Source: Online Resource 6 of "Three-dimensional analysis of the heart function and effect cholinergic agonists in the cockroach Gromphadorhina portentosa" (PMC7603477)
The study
The authors dissect Madagascar hissing cockroaches to expose the dorsal vessel (the tubular insect heart, with an anterior part called the aorta and a longer abdominal part called the heart), record its movements by video and with an isotonic transducer, and test how it responds to acetylcholine, nicotine and muscarine.

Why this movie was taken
It belongs to the part of the work on hemolymph flow and the valves inside the vessel; no cholinergic drug is mentioned for it. A drop of fluorescein, used as a flow marker, was placed at the anterior part of the dorsal vessel of a dissected animal. Ventral view, anterior to the left; the vessel runs horizontally across the single panel. Lit with black light (365 nm): fluorescein appears green, and most of the rest of the picture is blue. The orange arrows were added by the authors and point to the aorta section. Frame interval and scale are not given.

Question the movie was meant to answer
When dye is applied at the anterior end, where along the dorsal vessel does it go, and how does this relate to the movements of the vessel?

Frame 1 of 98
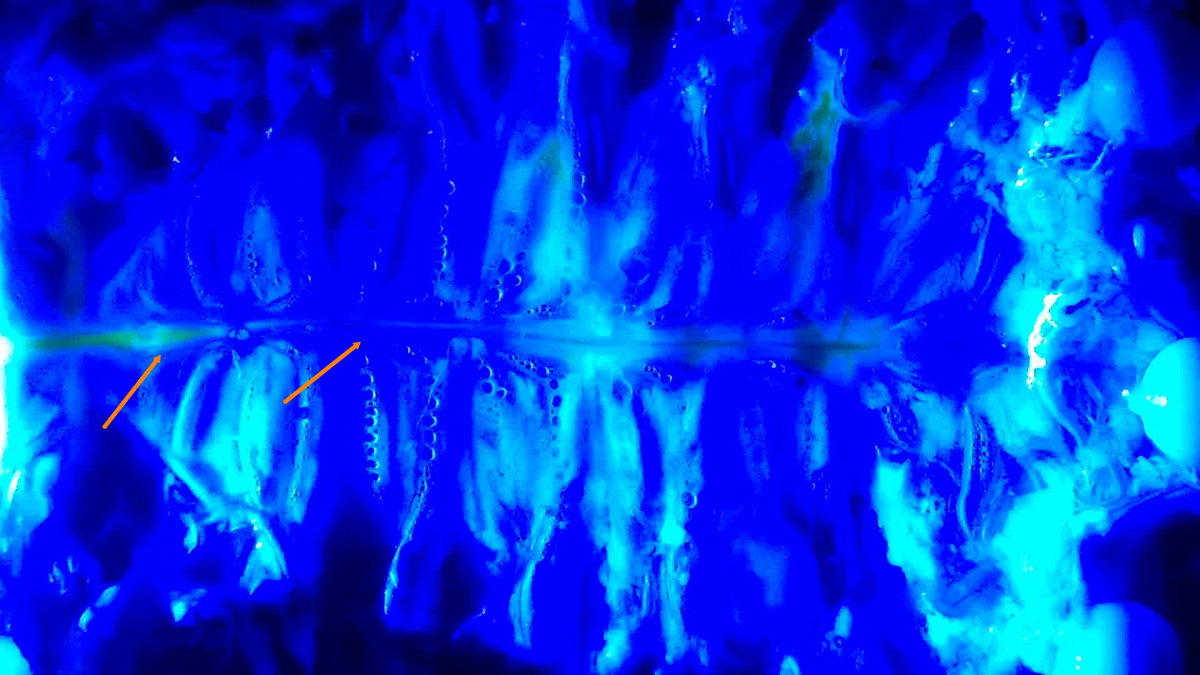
The dorsal vessel, the cockroach's tubular heart, lies exposed along the body midline, with the narrow aorta leading toward the head and the longer abdominal heart behind it. The paler segmental tissue on either side is probably a mix of fat body, alary muscle and tracheae, which support and supply the vessel. In insects generally, hemolymph enters the heart through paired ostia as it relaxes, and a contraction wave in the muscular wall, usually travelling from back to front, drives it through the aorta to the head. Flaps at the ostia and valves inside the tube limit backflow. Placing fluorescein at the front tests this from the outflow end: it can show whether fluid goes backward against the usual direction, and where it stops.

At this moment fluorescein occupies the most anterior stretch of the aorta and tapers off just behind the first arrow, while the aorta at the second arrow has no clear signal. Whether the dye is inside the lumen or along the outer wall cannot yet be decided. Patches of similar signal over the posterior heart and in one lateral tissue could be earlier dye, spillover or autofluorescence, so they do not show transport. A single frame cannot tell whether the vessel is contracting or relaxing.

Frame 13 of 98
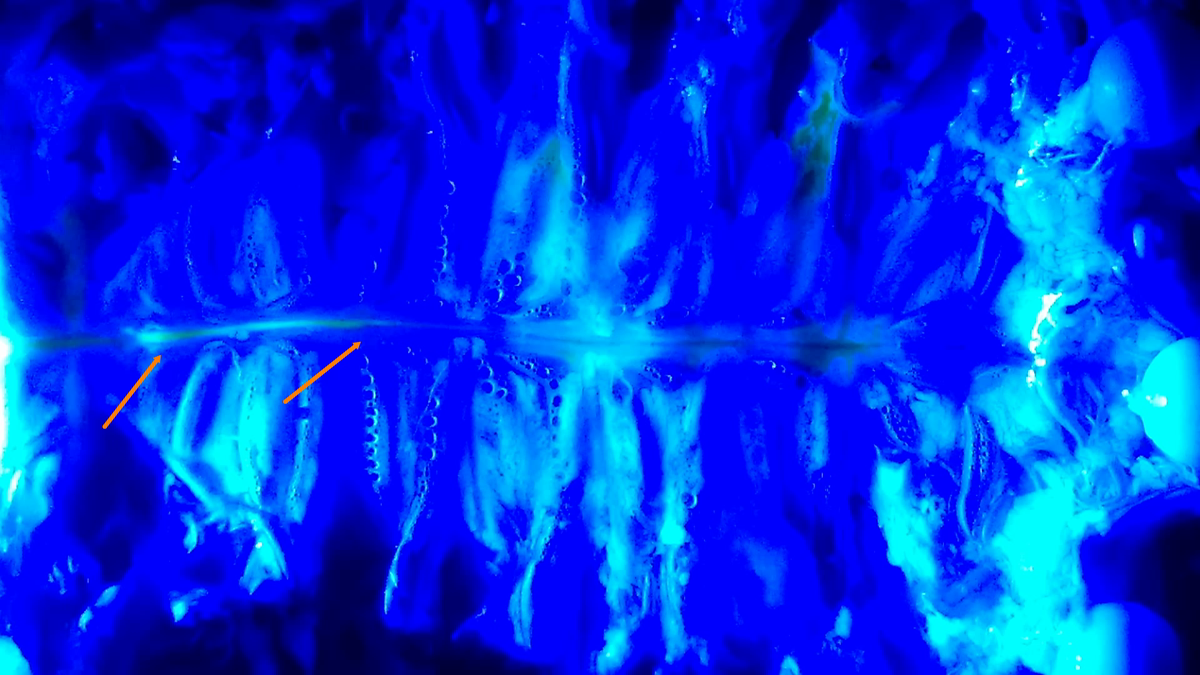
The aorta is carrying fluid backward, from the head end toward the heart, opposite to the usual direction of insect heart output. The leading end of the fluorescein advances in every step, from just behind the first arrow to about the second, with no visible return. Meanwhile the stretch ahead of the first arrow dims, so dye is being displaced backward rather than simply spreading from a constant source. That loss behind a moving front argues for bulk flow over diffusion. The signal keeps to a narrow line without spilling onto neighbouring tissue, which favours dye inside the lumen, though a film along the wall is not excluded.

The drive is probably suction as the vessel behind relaxes and widens, or a contraction wave running backward; pressure from the applied drop is another possibility. No clear contraction wave is visible to choose between them. The patches over the posterior heart have not changed, so there is no sign yet that this dye has reached it.

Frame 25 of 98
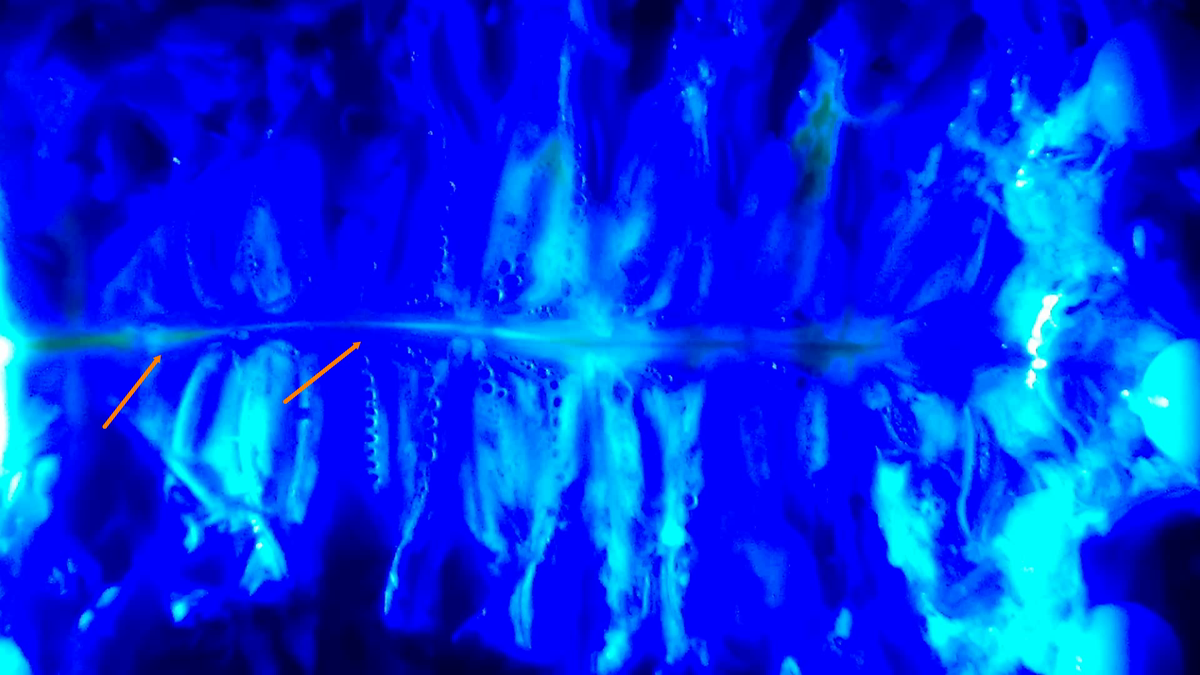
The aorta passes its fluid backward in separate pulses rather than as a steady stream. The first slug of fluorescein runs on past the second arrow and enters the front of the broader heart region by about frame 17, where the midline abruptly gains signal. The aorta between the arrows then thins from front to back, until the dyed column is about half as wide as at frame 13. It was already narrow while still bright, so this is probably a narrowing lumen and not only loss of dye. Meanwhile a second slug gathers ahead of the first arrow, and its leading end is now just behind that arrow.

From about frame 19 the delivered dye also creeps forward again. The front edge of the bright streak in the rear aorta advances toward the second arrow, and that stretch widens while the middle is thin. In grasshopper hearts backflow can directly follow a forward flow event (PMC2672055), so to-and-fro flow within a beat is plausible here. This emptying, refilling and partial return argue against diffusion or steady pressure from the drop alone and fit rhythmic pumping. The older patches over the posterior heart show no clear change.

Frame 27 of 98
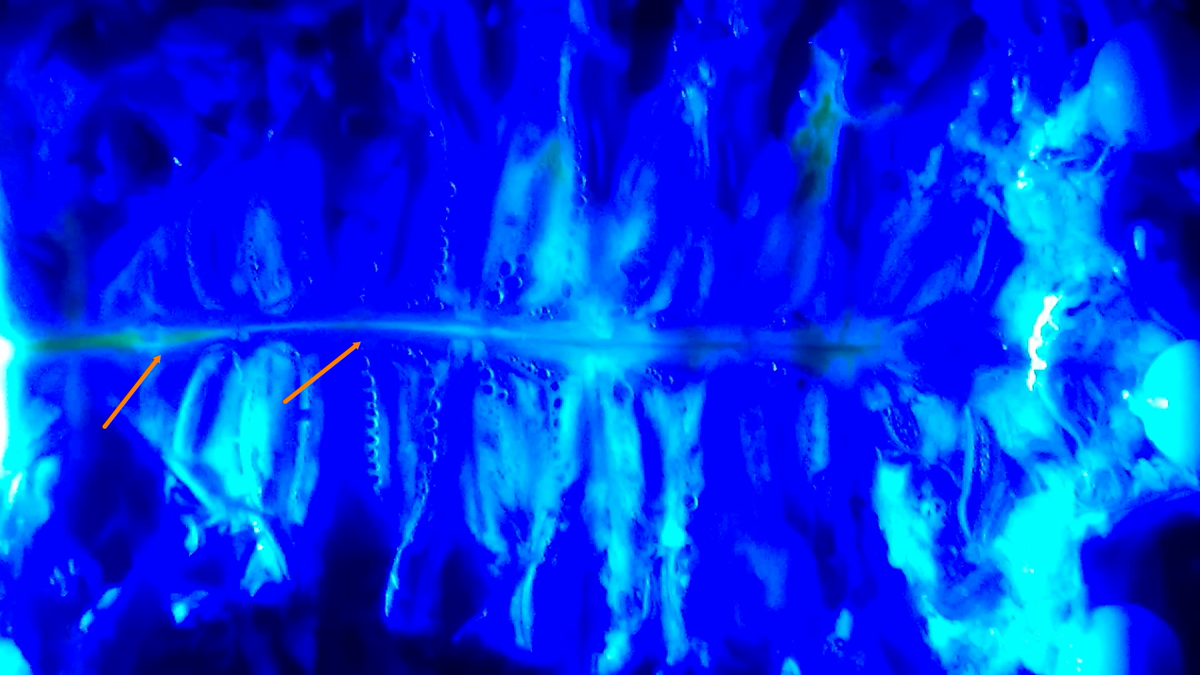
The aorta is starting to refill, and dye enters it from both ends. Just ahead of the first arrow the fluorescein strengthens, the paler gap at that arrow narrows, and the second slug reaches slightly farther back. At the same time the dye at the front of the heart weakens while the rear aorta and the second arrow gain signal, so part of the first slug is moving forward again, in the usual direction of insect heart output.

The thread between the arrows becomes broader and more even, and it widens most near the second arrow, on the side facing the heart. This probably means that the aortic wall is relaxing and the lumen reopening, taking up fluid from whichever end offers it; a forward push from the heart could add to the flow from behind. The slight shift of tissue and tracheae is the same all over the preparation, so it does not show a beat pulling on the vessel. The posterior patches are unchanged. This step therefore reloads the aorta and, for the moment, takes dye back from the heart.

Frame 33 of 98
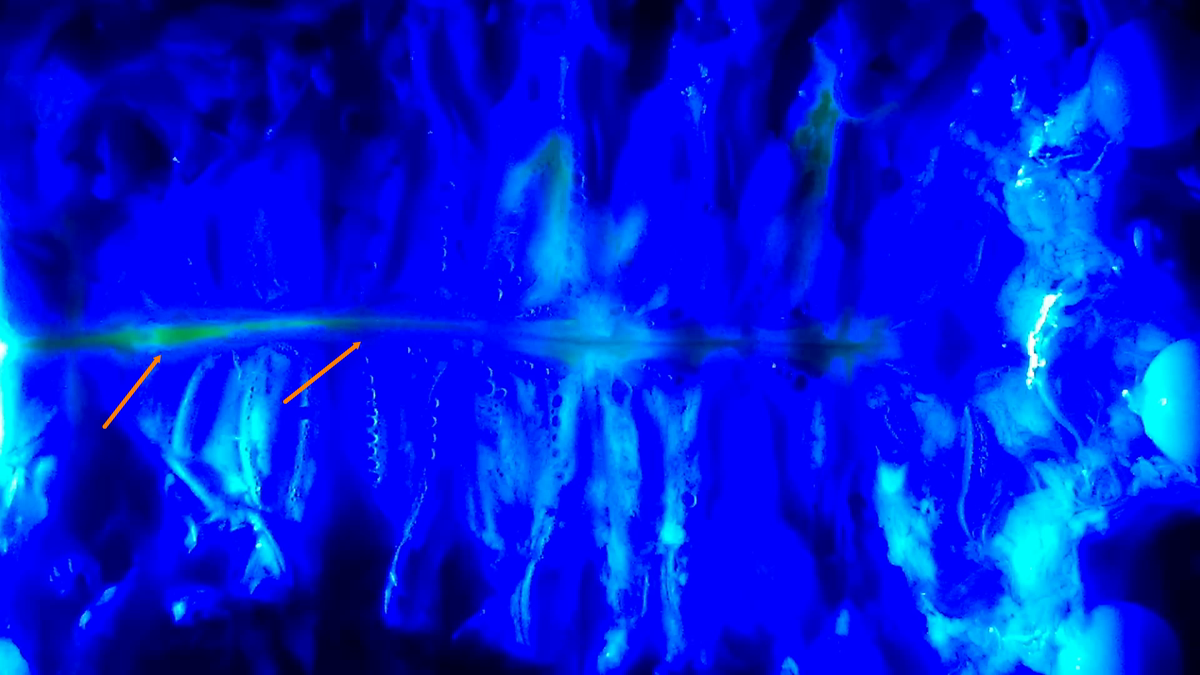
The aorta keeps filling, and the second slug of fluorescein, coming from the front, merges with dye returning from the heart side. Just behind the first arrow the dyed column grows broader and stronger and tapers toward the heart. Signal at and just behind the second arrow peaks around frame 29, before the stretch between the arrows has filled, and the line then becomes nearly continuous. This dye is at least partly the first slug moving forward: the front of the heart and the rear aorta lose signal first, and the brightest part of the streak shifts toward the second arrow.

The picture dims over these frames from a change in light or exposure, but the loss at the front of the heart is far greater than in equally bright tissue nearby, so that region really empties. By the end the aorta behind the second arrow is fading too.

The column between the arrows about doubles in width, which supports a relaxing, distending aorta. Taking in fluid from both ends is what a widening tube would do, but a forward pulse from the heart meeting the slug at the front would look similar. The posterior heart shows no delivery.

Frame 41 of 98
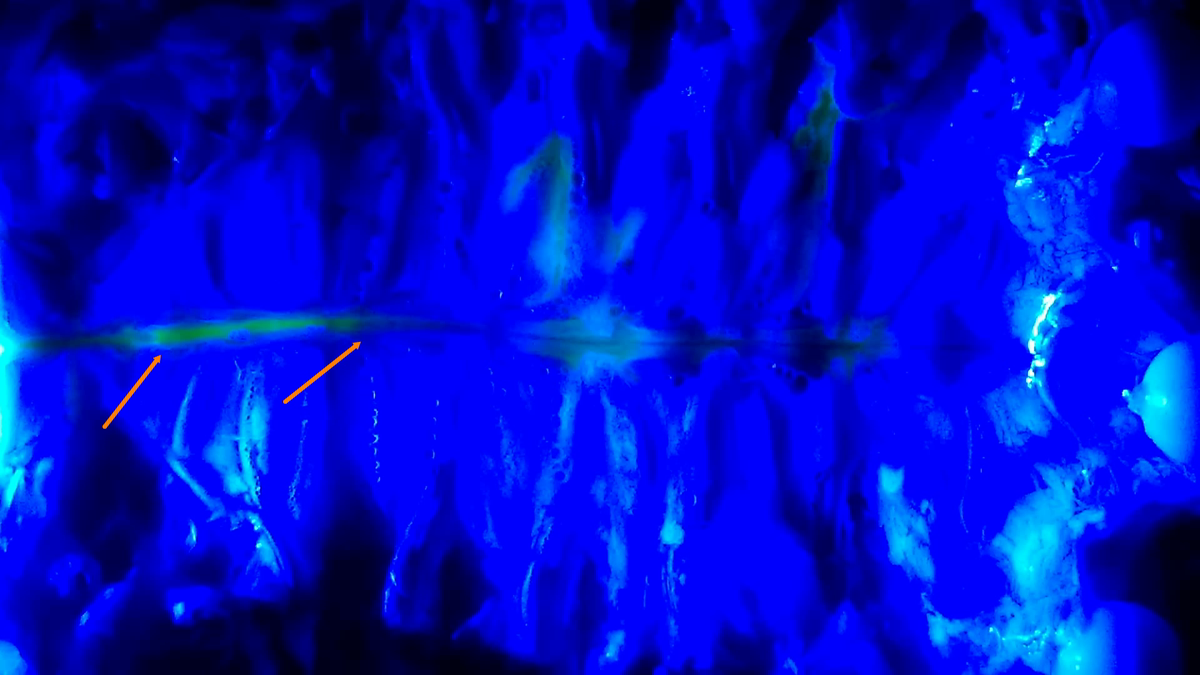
The aorta is now loaded along the whole stretch between the arrows. The fluorescein column, widest just behind the first arrow at the start, broadens progressively backward until it is stout and nearly continuous up to the second arrow. Because this gain builds in small steps while the surrounding tissue dims, it reflects dye entering rather than brighter light.

The backward spread of the wide region fits an aorta that distends as the second slug moves in. The dyed stretch ahead of the first arrow does not grow and perhaps weakens slightly, as expected if its dye is feeding this column. A relaxing wall drawing fluid in remains the likeliest explanation, but passive stretching by fluid pushed from the front would look similar.

Behind the second arrow the signal still tapers to a faint thread, with no clear delivery to the heart. A narrowed segment or a valve there might be holding the column back, though neither is visible; the slug may simply not have moved on yet.

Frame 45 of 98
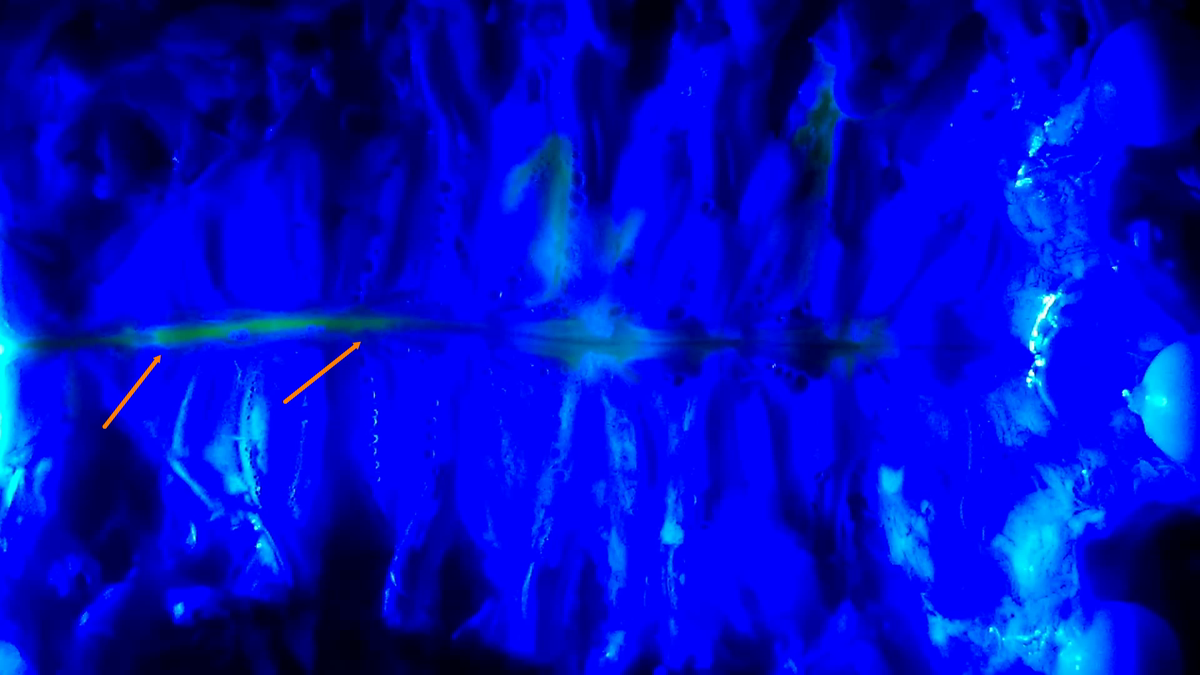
The aorta is moving its second fluorescein slug backward again, now past the second arrow. Between the arrows the column hardly widens any more. Instead the gain has shifted to its rear end, where the patch at the second arrow strengthens, joins smoothly with the column ahead and extends a short way toward the heart. The stretch just behind the first arrow stays filled but looks slightly weaker, so dye is probably being passed along the tube as well as added from the front.

This steady advance weakens my earlier suggestion that a narrowing or closed valve at the second arrow was holding the column back; the slug had simply not arrived. The front of the aorta shows no clear narrowing behind the slug, so relaxation spreading toward the heart and drawing fluid in fits at least as well as a backward squeeze, though gentle pressure from the drop would look similar. Farther back the signal still thins to a faint thread, and the heart patches are unchanged, so this slug has not visibly reached the heart.

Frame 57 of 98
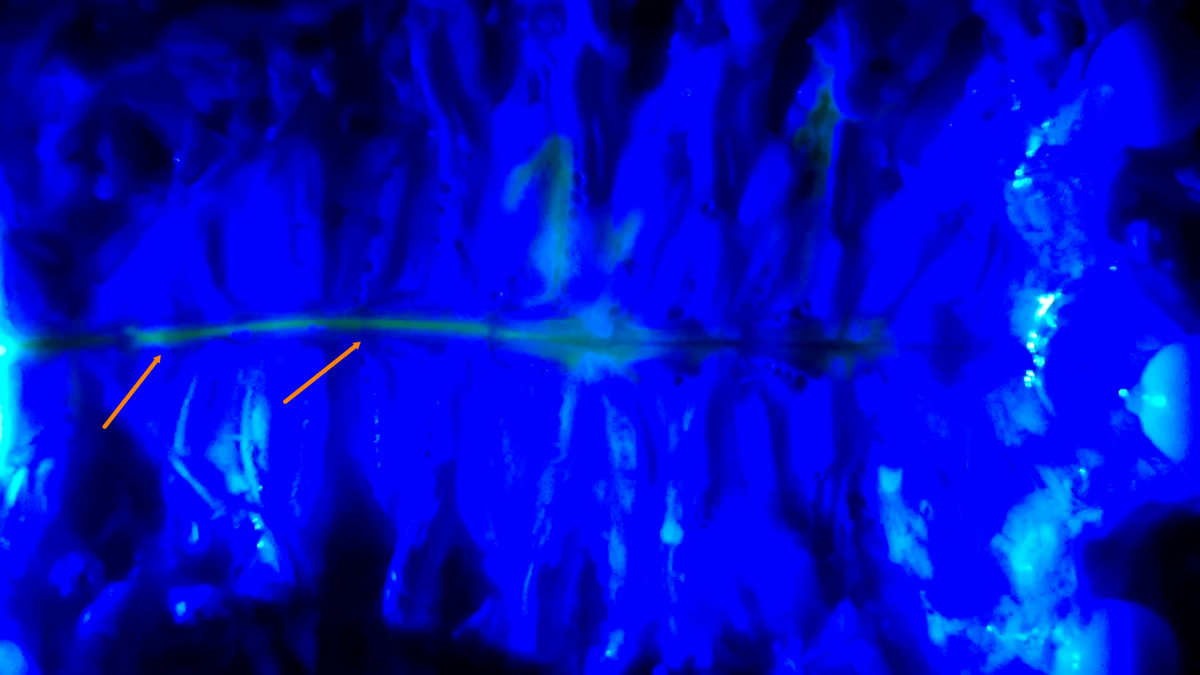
The aorta delivers its second fluorescein slug into the heart along the first slug's route. The leading end runs backward from just past the second arrow and reaches the front of the pale, broad heart region around frame 51. It then crosses a short dark band at that junction and continues as a tapering streak along the midline, reaching about the middle of the pale region by frame 57. The dark band stays in place while dye passes, so it could be a valve or a strand of tissue over the vessel; no flap can be seen.

The aorta behind the first arrow thins mainly after the slug has reached the heart, and the stretch ahead of that arrow stays weak, so fluid leaves the front faster than new dye replaces it. Because the advance largely precedes the thinning, suction from a relaxing region farther back fits somewhat better than a squeeze from the front. The column between the arrows narrows by about a third while its brightness falls little, so the lumen is probably recoiling or contracting, though a refocusing during these frames makes small changes in width less certain.

Behind the pale region the heart keeps its dark midline, so this pulse has not yet gone deeper.

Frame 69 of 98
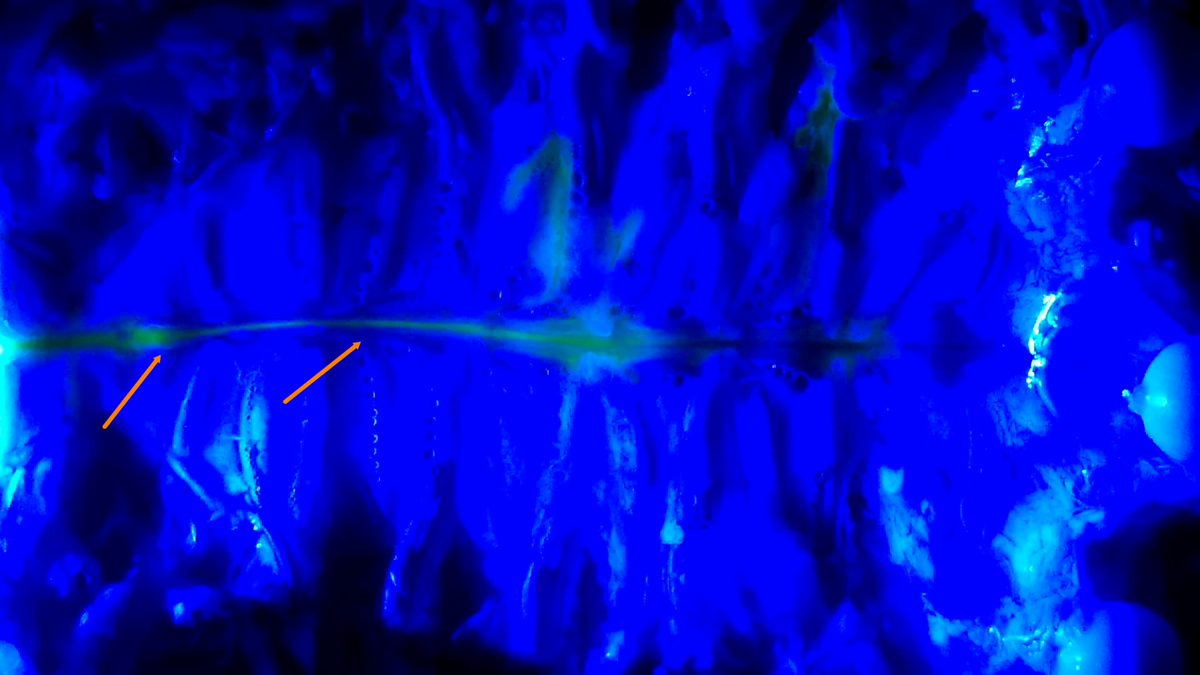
The aorta has entered the same phase as at frame 25, loading a third fluorescein slug at the front while the second drains into the heart. Dye strengthens ahead of the first arrow and gathers into a swelling that ends bluntly there. Just behind it, the aorta thins to a fine thread, and the thinning then extends backward to the second arrow. Over the same frames, the streak inside the front of the heart strengthens and lengthens, and the dark midline fills as far as the rear of the pale region, so the heart is probably collecting what the aorta loses.

The column between the arrows shrinks to about half its width. Because the thread begins right beside abundant dye, dye loss alone explains it less well than a narrowed lumen that holds the new slug back. A contraction running backward, or recoil as the tube empties, would both fit, and a valve near the first arrow could contribute, though no flap is visible. This makes a squeeze likelier for the emptying phase than I suggested at frame 57; suction could still drive filling. Behind the pale region the heart keeps its dark midline, so delivery has not visibly gone farther.

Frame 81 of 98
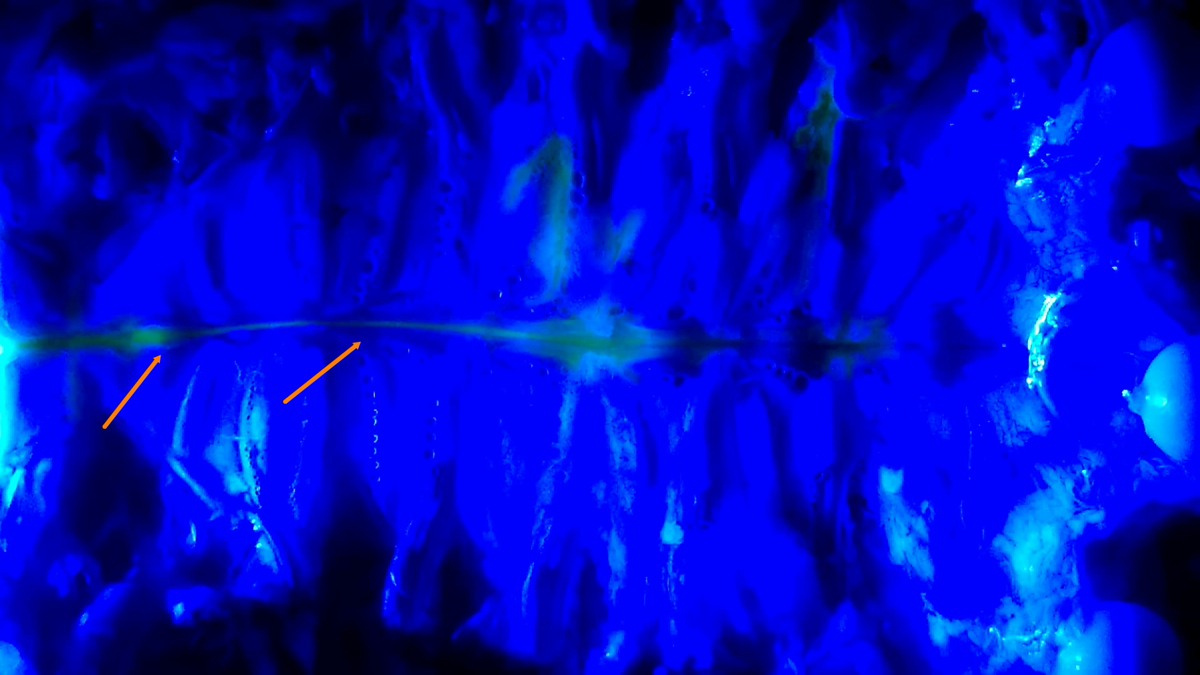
The aorta finishes draining its second fluorescein slug toward the heart while the third stays parked at the front. The fine thread that had reached the second arrow now extends behind it: the dyed stretch there thins and dims gradually, leaving a strand that broadens only near the pale front of the heart. Emptying has thus run from front to back. This fits a narrowing that travels backward, although the tail of a departing slug would give the same order.

The third slug keeps its blunt end at the first arrow throughout, without visibly advancing or leaking into the thread. Steady pressure from the drop is therefore not enough to move it; the aorta probably has to relax and reopen first, or a valve there has to open, though neither is visible. The streak at the very front of the heart has begun to weaken, while the midline farther back in the pale region holds its gain. Nothing visibly returns forward, so dye is probably moving on or being diluted. Behind the pale region the midline is still essentially dark.

